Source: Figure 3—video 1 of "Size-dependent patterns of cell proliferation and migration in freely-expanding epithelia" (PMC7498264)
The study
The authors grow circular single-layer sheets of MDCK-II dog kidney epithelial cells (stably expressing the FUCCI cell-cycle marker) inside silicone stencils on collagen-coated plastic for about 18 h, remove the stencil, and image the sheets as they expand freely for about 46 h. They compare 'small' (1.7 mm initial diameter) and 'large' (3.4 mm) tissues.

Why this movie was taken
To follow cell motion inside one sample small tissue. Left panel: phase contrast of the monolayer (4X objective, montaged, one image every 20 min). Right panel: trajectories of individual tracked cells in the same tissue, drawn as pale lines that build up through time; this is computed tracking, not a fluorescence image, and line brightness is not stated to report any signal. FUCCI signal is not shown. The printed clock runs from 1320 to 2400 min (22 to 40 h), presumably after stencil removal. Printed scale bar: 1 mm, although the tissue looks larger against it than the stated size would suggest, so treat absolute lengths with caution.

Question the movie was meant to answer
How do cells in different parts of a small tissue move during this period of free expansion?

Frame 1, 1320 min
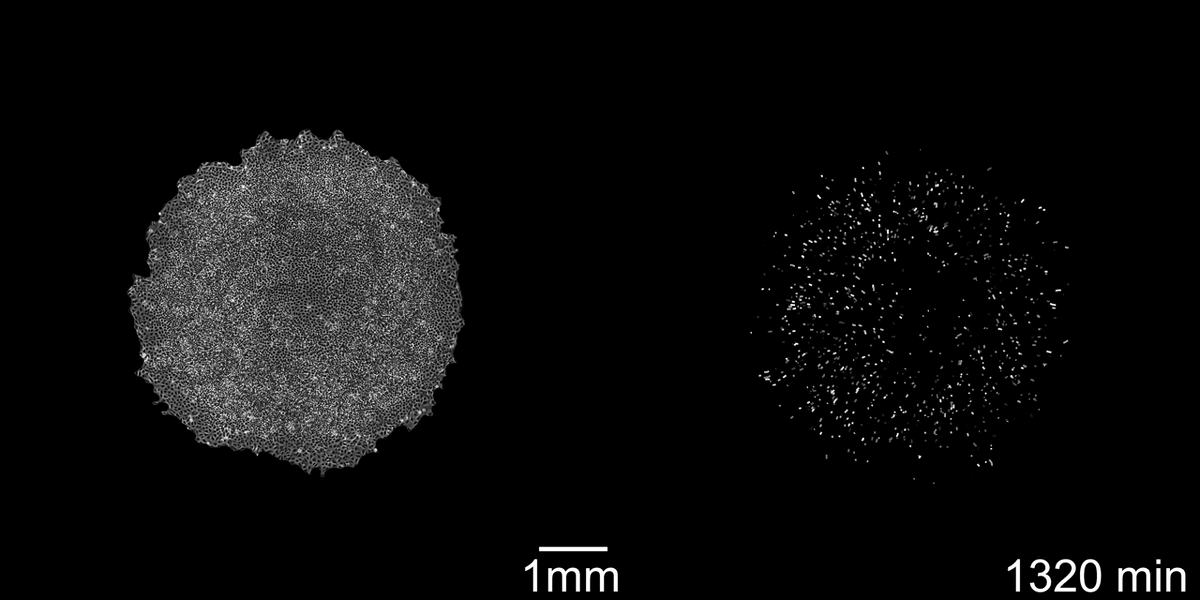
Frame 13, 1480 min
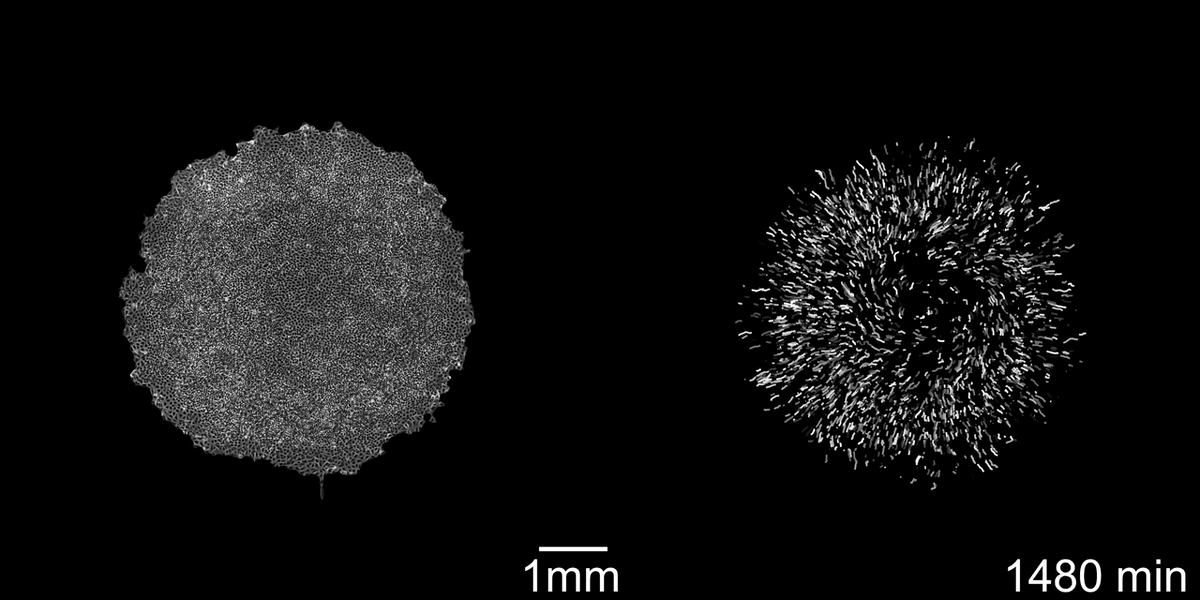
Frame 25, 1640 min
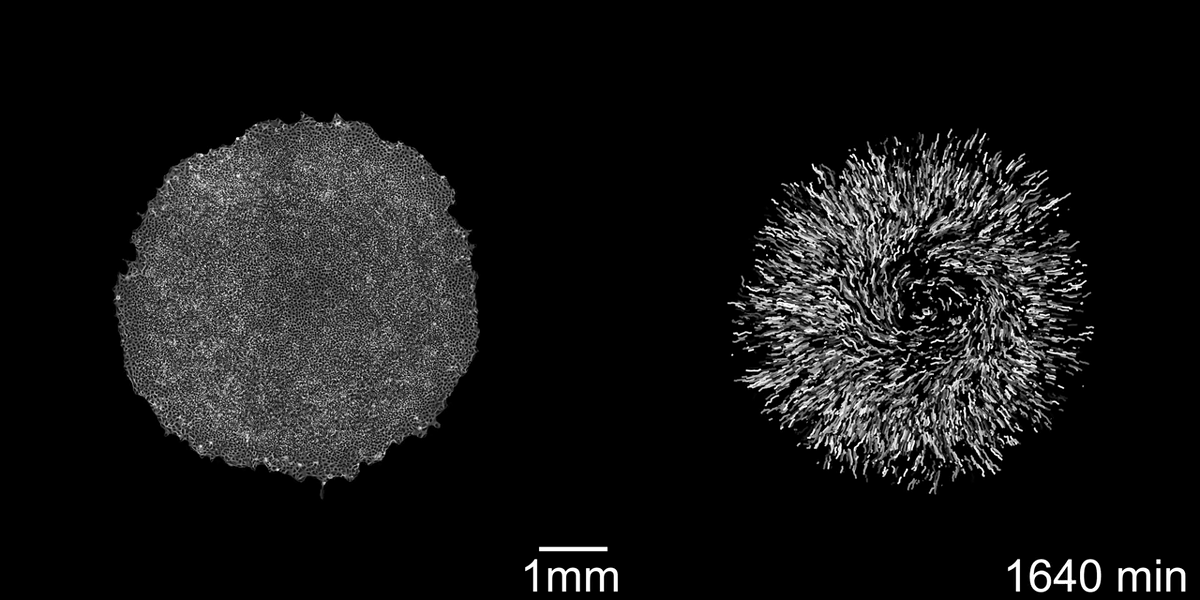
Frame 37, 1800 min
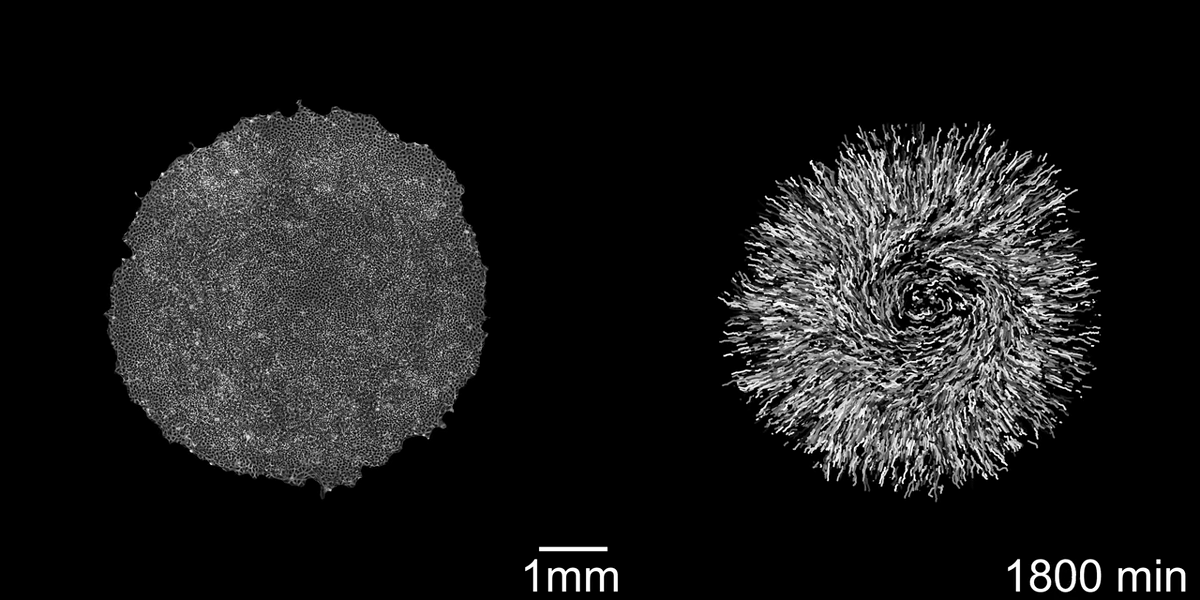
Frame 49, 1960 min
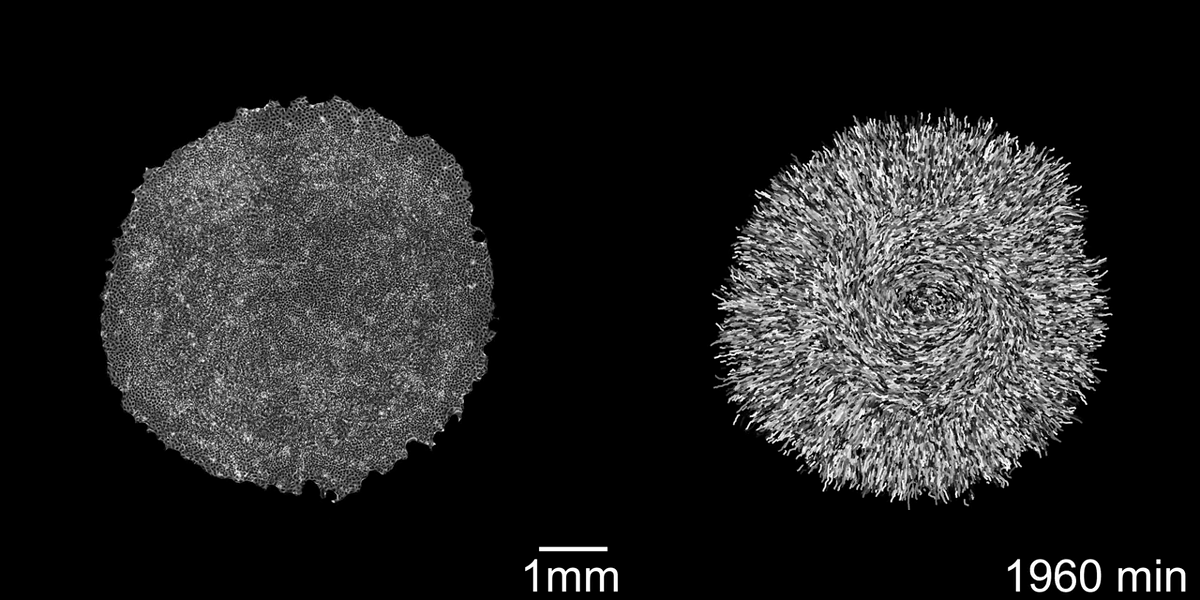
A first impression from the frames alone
Inner cells seem to change direction, from spiral to circle, at nearly constant speed. In the earlier notes, inner cells first move about 13-15 µm/h around the axis and about as fast outward. By 1640 min they move about 19 µm/h around with roughly a third less outward drift, and by 1800-1960 min about 20 µm/h around with outward drift falling to almost none. Combining the two components gives about 20 µm/h throughout. So rotation may not be added to the flow: cells may keep their crawling speed and turn their polarity from outward to circumferential as outward motion becomes blocked. This is inferred from averaged components, and single-cell speeds were not measured.

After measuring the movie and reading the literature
Inner cells turn from outward to circling
In one small kidney-cell sheet, local flow 0.3 to 0.8 mm from the vortex centre turned from partly outward to nearly circular over about 10 hours while its speed stayed near 21 µm/h; the paper already reports that inner speed stays high as outward motion fades, and whether single cells hold their speed is untested.

When a small MDCK sheet expands, its inner tissue first moves partly outward and later circles the centre. The first reader proposed that inner cells turn at nearly constant speed. What could not be tested comes first: single-cell speeds, polarity, traction, and whether outward motion is blocked.

Local flow in the main movie agrees with the observation. After removing repeated images and checking the method on synthetic spirals, I found that in the ring 30-60 px from the vortex axis speed was 0.77 px/20 min at 1320 min and 0.80 at 1920 min. Outward velocity fell from 0.42 to 0.02, circular velocity rose from 0.61 to 0.78, and heading turned from 55 to 89 degrees. Of computed paths starting 30-70 px out, 82-83% made both changes and held speed within 20%. These are 600 correlated seeds per band in one tissue, not independent cells. The authors' drawn tracks turn similarly. The printed bar is wrong; corrected, the speed is about 22 µm/h.

The rule does not travel well. In the second small tissue the ring averages look alike, but along 22-31 h paths speed rose as rotation grew, and only 15-25% of paths turned at steady speed. In the large-tissue vortex 1-27% did, and circular speed fell along with outward speed after 18 h. In the other large tissue outward speed faded without rotation in the ring measured. Even in the main movie, tissue at 90-130 px slowed, one inner quadrant sped up, and after about 2000 min speed fell with no outward motion left to lose.

So turning is seen; a conserved crawling speed and polarity turned by blocking are not shown. Crowding may set speed: the paper links speed to density, and inner speed falls as central density rises. But it cannot be the whole story, because mean central density falls strongly between about 8 and 20 h with little change in central speed. My own density proxy failed its control. Separate outward and vortex flows that nearly cancel in one tissue remain a serious rival.

The paper already states that small-tissue centres keep high speed while radial velocity falls, and ties this to the vortex. What is left is the path-level balance in one tissue. Tracking single nuclei, with a polarity marker, in several small tissues would decide.

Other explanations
1. Cells hold a crawling speed and actively turn polarity because outward motion is blocked (first reader). For: 82-83% of main-movie paths turn and hold speed. Against: the second small tissue speeds up along paths as it turns (15-25%), which meets the first reader's own refutation test at the level of local flow; the large vortex loses outward AND circular speed together (0.43 to 0.18); late slowing has nothing left to redirect; rotation was already strong at frame 1. Needed tests (single-cell speed and heading, polarity marker, new free space or edge ablation) cannot be run on these files. About 20%.
2. Separate outward and vortex flows whose changes nearly cancel in one tissue. For: speed rises, holds or falls in different tissues and rings; the paper's model makes the vortex a bulk instability separate from the edge. Against: close cancellation at two neighbouring rings of the main movie. About 33%.
3. Measurement artefact. Against: synthetic tests, agreement across lags, axes and drawn tracks. About 2%.
4. Different material loses outward motion and gains rotation. Against in the main movie: 87-96% of paths starting at 30-70 px show both; not excluded at 15-30 px (56%).

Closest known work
PMC7498264 (source, opened): nearest. Same tissues, same central fact (high speed, fading radial velocity, growing vortex). Left as new: speed and heading followed together along computed paths, with about 82% turning at near-constant speed in 1 small tissue and not clearly in the second.
PMC9943890 (T84 colonies, opened by keyword passages): freely expanding colonies rotate with limited radial motion; much smaller, with faster tangential motion at the edge; no outward-to-circular turn in the passages read.
PMC4686989 (abstract from search only): model in which polarity aligning with velocity gives coherent rotation under confinement.
PMC12424739 (abstract from search only): feedback starts rotation in the fly egg chamber.

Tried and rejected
Printed scale bar: rejected, about 1.6 times too short. Trajectory-panel fill-in as flow: set aside, accumulated drawing with a second batch of tracks from about frame 38-40. Texture frequency as a density proxy: failed its positive control. Centre ring of the large tissue in Fig 1 video 1: undefined because a grid point fell on the axis. First run on that movie ran out of memory and was redone on a smaller grid. My earlier claim that flat speed repeats in the second small tissue is narrowed to ring averages after the path test. Elliptical tissues were not analysed.

